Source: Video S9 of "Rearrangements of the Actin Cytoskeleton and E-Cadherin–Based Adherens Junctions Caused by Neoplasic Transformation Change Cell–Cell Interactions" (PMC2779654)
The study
The authors compare a nontransformed rat liver epithelial line (IAR-2) with transformed lines derived from it, looking at the actin cytoskeleton, E-cadherin-based adherens junctions and how cells behave when they meet.

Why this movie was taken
It follows E-cadherin in living transformed cells while cells from the two sides of a wound meet; a companion movie shows nontransformed IAR-2 cells. The cells are IAR-6-1 (transformed with the carcinogen dimethylnitrosamine), stably expressing GFP-E-cadherin. A narrow wound (about 100 µm) was scraped in the monolayer with a needle and left for about 3-4 h until it began to close. Single greyscale fluorescence panel; bright signal is GFP-E-cadherin. No drug treatment is mentioned. Images every 30 s for 47 min; the clock at top right reads 0 to 47 min. No scale bar is visible in the frames shown.

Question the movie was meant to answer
Where does GFP-E-cadherin appear when these cells meet, in what shape and arrangement, and does this change over time?

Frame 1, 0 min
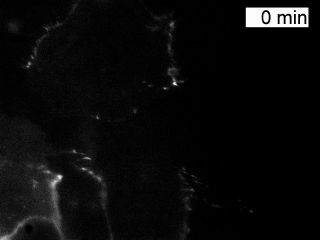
These are chemically transformed rat liver epithelial cells moving in from both sides of a scraped wound, and where they meet they must build adhesions from scratch. E-cadherin spans the membrane and binds E-cadherin on the neighbour, while its tail, through β- and α-catenin, couples to actin. Clusters that survive actin-driven pushing and pulling can grow into junctions. In nontransformed epithelia, new contacts commonly mature into a continuous belt backed by a circumferential actin bundle. Transformation often disrupts that bundle, so the movie asks what arrangement E-cadherin adopts here and whether it lasts.

At the start, cells within each sheet already adhere along their sides. GFP-E-cadherin is fairly continuous on some lower boundaries but beaded and ragged on others, and it concentrates where one lower boundary ends near the wound. Between the two sheets, E-cadherin appears only as scattered puncta and short dashes; two puncta on the upper cell's wound-facing side are joined by a very faint line, so this contact has probably just begun. Some dashes beside the lower boundaries lie at an angle to the cell border, as if adhesions were being drawn out along pulling actin bundles, though actin is unlabelled. The dim diffuse reporter just outlines the free edge of the upper cell beside this contact and the lamella of the brightest lower cell, which a dark gap still separates.

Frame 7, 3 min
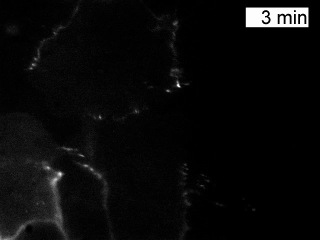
The cells are adding and remodelling small E-cadherin clusters where they meet, without yet building a continuous junction. Along the wound-facing side of the upper cell, two isolated puncta gain neighbours, and the very faint line already present between them strengthens against the background and becomes beaded. This suggests that an opposing lamella now touches it at more points, letting cadherins cluster in trans; delivery of new protein is also possible.

Turnover runs alongside growth. Beside the upper lateral boundary some dashes fade while the bright cluster at its tip persists. The dashes above the lower cells shift and stretch along their length within minutes, and the lower right boundary ends in a row of short, parallel dashes. Such oriented clusters fit adhesions under pull from actin bundles, though membrane movement could also carry them.

The brighter lower cell's lamella advances slightly toward the gap. Inside that cell, a patch breaks into smaller spots, probably vesicles carrying E-cadherin, with no visible link to the new contacts.

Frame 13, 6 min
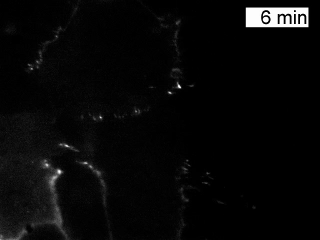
The new contact between the two sheets is growing as a row of separate E-cadherin clusters rather than sealing into a line. Along the wound-facing side of the upper cell, the faint broken line has resolved into short dashes, many standing steeply across the contact, and new clusters extend the row toward the bright lower cell. This arrangement suggests that each cluster is drawn out by actin bundles pulling across the contact; interdigitating membrane folds could look similar.

Above the lower cells, the two neighbouring dashes draw together over about a minute and become one longer, brighter streak, so clusters can apparently coalesce along their length as well as turn over. At the tip of the upper left boundary, the row of dashes rearranges into a looser group, showing that this older contact also remains labile at its end.

The bright cell's faint lamella spreads further toward the upper cell, but no E-cadherin clusters have yet appeared along its leading edge.

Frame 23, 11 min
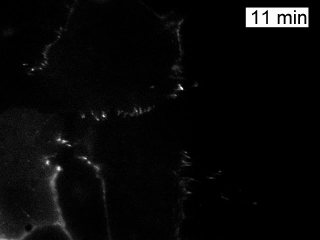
The contact between the two sheets is strengthening, but as separate radial adhesions rather than a belt. Along the upper cell's wound-facing side, the E-cadherin dashes lengthen and stand closer together, most clearly in the half farther from the bright cell, while a gap still divides the row. The nearer half creeps toward the farther one, which stays in place. The upper cell's side boundaries shift the same way, so its own movement may carry the nearer adhesions. Clusters that elongate across the contact fit recruitment under actomyosin pull from both cells, though overlapping membranes remain possible.

The merger above the lower cells proves reversible: by about 8 min the single streak is breaking up, and it ends as a short chain of spots. At the tip of the upper left boundary, one cluster separates and stays behind as the boundary withdraws, so adhesions can be shed singly.

The comb at the lower right boundary lengthens toward the gap. The bright cell's lamella spreads until its shoulder meets the upper cell's dim edge with no resolvable dark gap. A small dash appears at the lamella's edge at about 7-8 min and then lies within it as a faint oblique line, but no row of clusters forms, so lack of a partner no longer explains this well.

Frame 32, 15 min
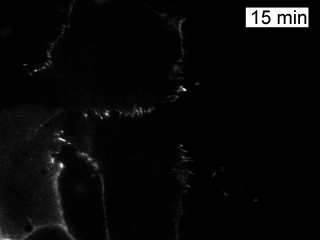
The cells are closing the gap in the contact between the two sheets without changing its architecture. E-cadherin dashes narrow the space that divided the row along the upper cell in two ways: new dashes appear at its margin, and the half nearer the bright cell keeps sliding toward the other half, which stays put. The upper cell's side boundaries move the same way, so its displacement probably helps bring the adhesions together. They remain separate and mostly cross the contact, as if each stays under its own pull, probably from actin bundles. At the upper cell's far corner, short parallel dashes also multiply toward the row.

Around the front of the narrow lower cell, the chain of spots shifts and realigns, and from about 14 min it sharpens into a bright oblique streak with smaller clusters on its wound side. The facing beads break into shorter pieces and creep toward it, so merging and splitting look like repeated remodelling rather than one-way maturation.

The bright cell's lamella edges forward along the upper cell's border. The oblique line within it becomes clearer, with spots along it by 15 min; this may be a membrane fold or an overlapping neighbour's edge, and it is not yet evidence of a junction.

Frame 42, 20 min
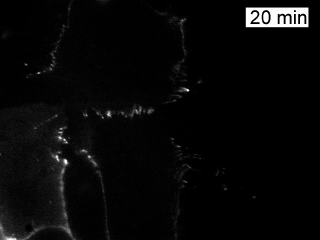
The cells keep the contact between the two sheets as a row of separate radial adhesions, while E-cadherin around it continues to be rearranged. Along the upper cell, dashes brighten and thicken modestly without fusing. The farther half holds its place, and the nearer half's creep toward it slows, although both side boundaries of the upper cell have kept shifting that way. This suggests that the clusters are stabilised individually, probably by actin bundles pulling across the contact, without a belt forming to link them.

At the upper cell's far corner, parallel dashes lengthen, and the comb at the lower right boundary extends toward the gap. Both fit adhesions being drawn out as the cells spread or pull.

In front of the narrow lower cell, the bright streak fragments from about 18 min into a stack of short dashes, another reversal of coalescence. The bright cell's boundary shifts toward this narrow cell, narrowing its front; pushing by one or contraction of the other could do this.

The oblique line in the lamella sharpens into a straight thread with spots at both ends, suggesting a taut fold or membrane strand, though its identity remains uncertain.

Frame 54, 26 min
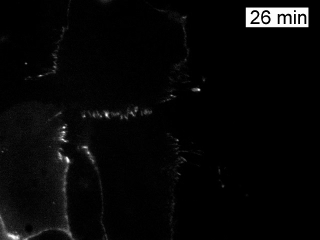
The cells complete the row between the two sheets while keeping it a set of separate radial adhesions. New E-cadherin dashes fill the space beside the isolated cluster at the row's end nearest the bright cell, clearly by 25 min. From about 22-24 min the row also reverses its creep and shifts as a group toward the bright cell. The lower right boundary moves the same way, while the upper cell's side boundaries keep moving the other way. The adhesions therefore no longer follow the upper cell's body; pull from the lower cell now probably dominates. They slide without fusing into a belt.

At the upper cell's far corner, the brightest dash moves steadily outward and condenses into an isolated, compact cluster, while its companions shorten or fade. A neighbour pulling away, or a retracting strand still carrying cadherin, could do this; it argues that adhesions here can be uncoupled one by one.

Between the bright and narrow cells, the stacked dashes align into a short comb. The narrow cell thins as both its side boundaries move inward, through its own contraction or squeezing by neighbours. The oblique thread shortens from its inner end, which fits a fold or strand relaxing better than a growing junction.

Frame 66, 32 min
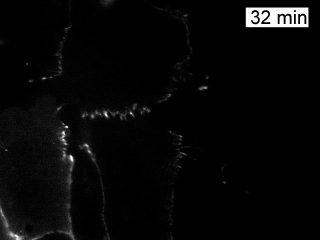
The cells now remodel their radial adhesions without converting them into a belt. Along the upper cell, E-cadherin dashes drift only a little farther toward the bright cell, but some neighbours cluster into thicker, zigzag groups with gaps between them. Local coalescence or bundling of their actin attachments could do this; total signal in the row has stopped rising, so the contact is changing more in grain than in extent.

Between the bright and narrow cells, new dashes fill the gap between the two stacks by about 29-30 min, making one comb down to the bright end of the older, smoother boundary. That boundary keeps moving into the narrow cell, so junctions can be displaced while adhesion persists.

The bright cell's lamella pushes lobes toward the upper cell, still without a cadherin row at its front. The oblique thread shortens to a compact dash that moves forward with the lamella's edge, so an adhesion at the end of a contact is now as plausible as a relaxing fold.

The isolated cluster beyond the upper cell's far corner moves farther out, dims modestly and becomes two-lobed without splitting, with a smaller, separate cluster beside it. Its growing distance supports uncoupling there, but its cadherin stays clustered.

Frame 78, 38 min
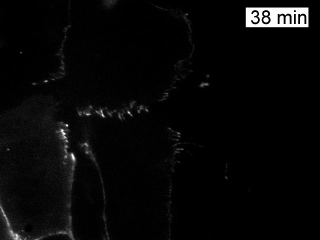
The cells keep the radial adhesions between the two sheets separate while the whole row resumes drifting toward the bright cell. Along the upper cell, E-cadherin dashes retain their zigzag grouping but lie more obliquely, and the nearer half moves faster, so the row stretches slightly. The lower right boundary shifts the same way, so the lower cell probably pulls the row along the upper cell's edge. Clusters that travel without fusing still fit separate actin attachments.

The compact dash ahead of the bright cell's lamella fades from about 34 min and is barely detectable by about 37 min: a transient adhesion or fold, not the seed of a lasting junction. The lamella's lobes merge into a smoother front, still without a cadherin row.

At the upper cell's far corner, a streak along the edge gives way to a ladder of short parallel dashes. The isolated cluster beyond it stops moving outward but drifts away from the wound, as do sparse clusters farther out, so a dim neighbour may be carrying it. Beside the upper left boundary, the cluster shed at about 8-11 min, long stationary, now moves off into that cell, perhaps internalised.

The comb between the bright and narrow cells persists, while the bright tip of the narrow cell's other boundary dims and loosens.

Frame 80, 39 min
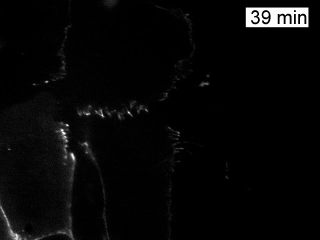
The cells hold the arrangement of their adhesions over this minute while the row's slow drift continues too gently to be clear in one step. Individual E-cadherin dashes along the upper cell, and those in the comb between the bright and narrow cells, can be matched one to one, with no fusion or loss. Separate clusters therefore outlast a minute, although earlier notes show that they regroup and travel over several. Such slow travel of an intact row means that any pulls from the two cells, probably through actin bundles, are close to balance but not equal, or that the attachments yield slowly. Membrane folds carried along by the cells would look the same, so this does not by itself show tension.

The detached cluster beyond the upper cell's far corner shows no clear jump, and the bright cell's lamella still has no row of E-cadherin at its front. The cluster shed earlier from the upper left boundary, now a spot within that cell, fades sharply, perhaps a vesicle leaving the focal plane, without any matching change at the junctions.

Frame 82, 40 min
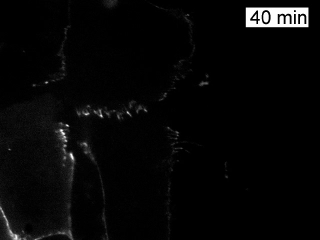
The cells keep their adhesions distinct for a further minute, with no clear growth, fusion or loss, as the contact shifts very slightly toward the bright cell. Along the upper cell, the E-cadherin dashes keep the same zigzag grouping while they move, and both the comb between the bright and narrow cells and the one at the lower right boundary keep their separate teeth. The lower right boundary creeps in the same direction, so the row probably still travels with the lower cell. The discontinuous arrangement is therefore a lasting state of these contacts rather than a brief step towards a belt, at least on this timescale. Actin bundles on both sides could maintain it, with cadherin molecules exchanging inside each cluster unseen, but total fluorescence cannot reveal that exchange.

The loosened tip of the narrow cell's other boundary remains a diffuse group of spots leading into a smooth, thin line, so the two kinds of organisation still coexist along one border. The detached cluster beyond the upper cell's far corner also persists, and no E-cadherin row appears at the front of the bright cell's lamella.

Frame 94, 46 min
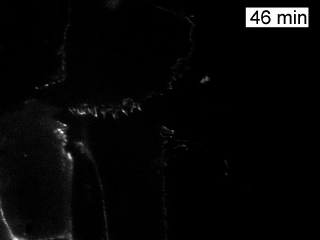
The cells now slide their radial adhesions faster without merging them. The row along the upper cell continues its drift toward the bright cell as a group, covering about a fourteenth of its own length in 6 min, with its dashes still separate and recognisable. The upper cell's left boundary stays nearly still, which argues against stage drift. The lower right boundary moves the same way at a similar or slightly higher rate, so the lower cell is probably shifting or contracting and carrying the row along the upper cell's edge. Adhesion persists under this displacement, so the contact yields without letting go.

At the upper cell's far corner, the lower end of the ladder loosens from about 43 min, and faint dashes now span the gap to the row: the contact extends, still discontinuously. Where the lower right boundary withdraws, some long teeth shorten into clusters apart from it, perhaps because their outer ends remain anchored to a neighbour.

The bright cell's lamella pulls back near the row from about 44 min, leaving a faint folded rim, probably a ruffle, with no cadherin row. The narrow cell's loosened tip becomes more diffuse.

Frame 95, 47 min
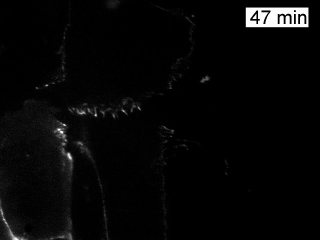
The cells end the movie with their contacts still built from separate E-cadherin adhesions. Over this last half-minute, the dashes along the upper cell and in the comb beside the bright cell can be matched one to one, with no fusion or loss. The row's drift toward the bright cell is not detectable over so short an interval, while the lower right boundary bows only slightly farther the same way and its detached teeth stay behind.

The folded rim of the bright cell's lamella softens into diffuse signal, which fits a transient ruffle better than a forming junction. A small spot inside that cell moves a short way, probably a vesicle, with no matching change at the junctions.

Over 47 min, then, these transformed cells added, regrouped and displaced separate clusters between the sheets without forming a belt there. The dashes began mostly across the contact and came to lie more obliquely as the row was carried first with the upper cell, in its nearer half, and later with the lower cell. Actin bundles pulling across the contact remain the likely cause of their separateness, but actin was not imaged, and a belt forming later cannot be excluded.

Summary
When epithelial cells meet, E-cadherin binds its counterpart on the neighbour and couples through catenins to actin, so the arrangement of its clusters probably reflects how actin pulls on the contact. At 0 min these transformed cells had only scattered E-cadherin puncta, short dashes and one very faint line between the two sheets. By 6-11 min they had built a broken row of dashes along the upper cell's wound-facing side, many standing across the contact. They filled its gaps by about 26 min, by adding clusters and by drawing the row's two halves together. From about 32 min neighbouring dashes regrouped into zigzags. The row also travelled: until about 20 min its half nearer the bright cell crept along with the upper cell, then from about 22-24 min the whole row reversed and drifted with the lower cell's boundary to the end, still as separate units.

Elsewhere, the streak in front of the narrow lower cell merged and split repeatedly before joining a comb beside the bright cell by about 30 min. Older lateral boundaries stayed smoother in places. The bright cell's lamella reached the upper cell's dim edge by about 11 min, advanced farther, then partly withdrew from about 44 min, without forming a cadherin row at its front.

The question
GFP-E-cadherin appears at the meeting edges as separate short dashes, at first mostly oriented across the contact and later more oblique, rather than as a continuous line along it. The arrangement changes: scattered puncta at 0 min, a gapped row at 11 min, a filled row at 26 min, zigzag groups at 39 min and a displaced but still discontinuous row at 47 min. The row's signal rises up to about 26 min although diffuse reporter fades throughout, probably by bleaching, so its growth is real. In the companion movie of nontransformed IAR-2 cells, cadherin at a similar wound contact lines up along the border within 13 min, so slow maturation alone is an unlikely explanation. The movie answers place, shape and change clearly, for one small group of cells. It answers cause only partly: actin and tension are not shown here, though fixed IAR-6-1 cells have radial junctions associated with thin actin bundles (PMC4514802). It cannot exclude later belt formation.

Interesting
1. The row slides without letting go. It creeps with the upper cell in its nearer half, then reverses and follows the lower cell while the upper cell's sides keep moving the other way until about 40 min. The motion is clear; which cell pulls is a guess. Label actin and the two cells' cadherins differently, then cut bundles in one cell by laser and see which way the row jumps.

2. Shed clusters outlast their separation from the edge. Beyond the upper cell's far corner, one cluster moves outward by 26 min and persists to 47 min, later drifting as sparse clusters farther out do, so a dim neighbour may carry it. Another, shed at the upper left boundary by about 8-11 min, sits still until about 36 min, then moves off. I am fairly sure of the movements, unsure of their nature. Add membrane and endosome markers.

3. The brightest cell builds no row at its lamella's front. No dark gap is resolvable between its shoulder and the upper cell from about 11 min, so lack of a partner is a weaker explanation than overlap or continued protrusion; the companion unlabelled movie of IAR-6-1 cells shows protrusion continuing after contact. The absence of a row is clear, true membrane contact uncertain. Label membranes to establish contact, then locally inhibit Rac and watch for clustering.

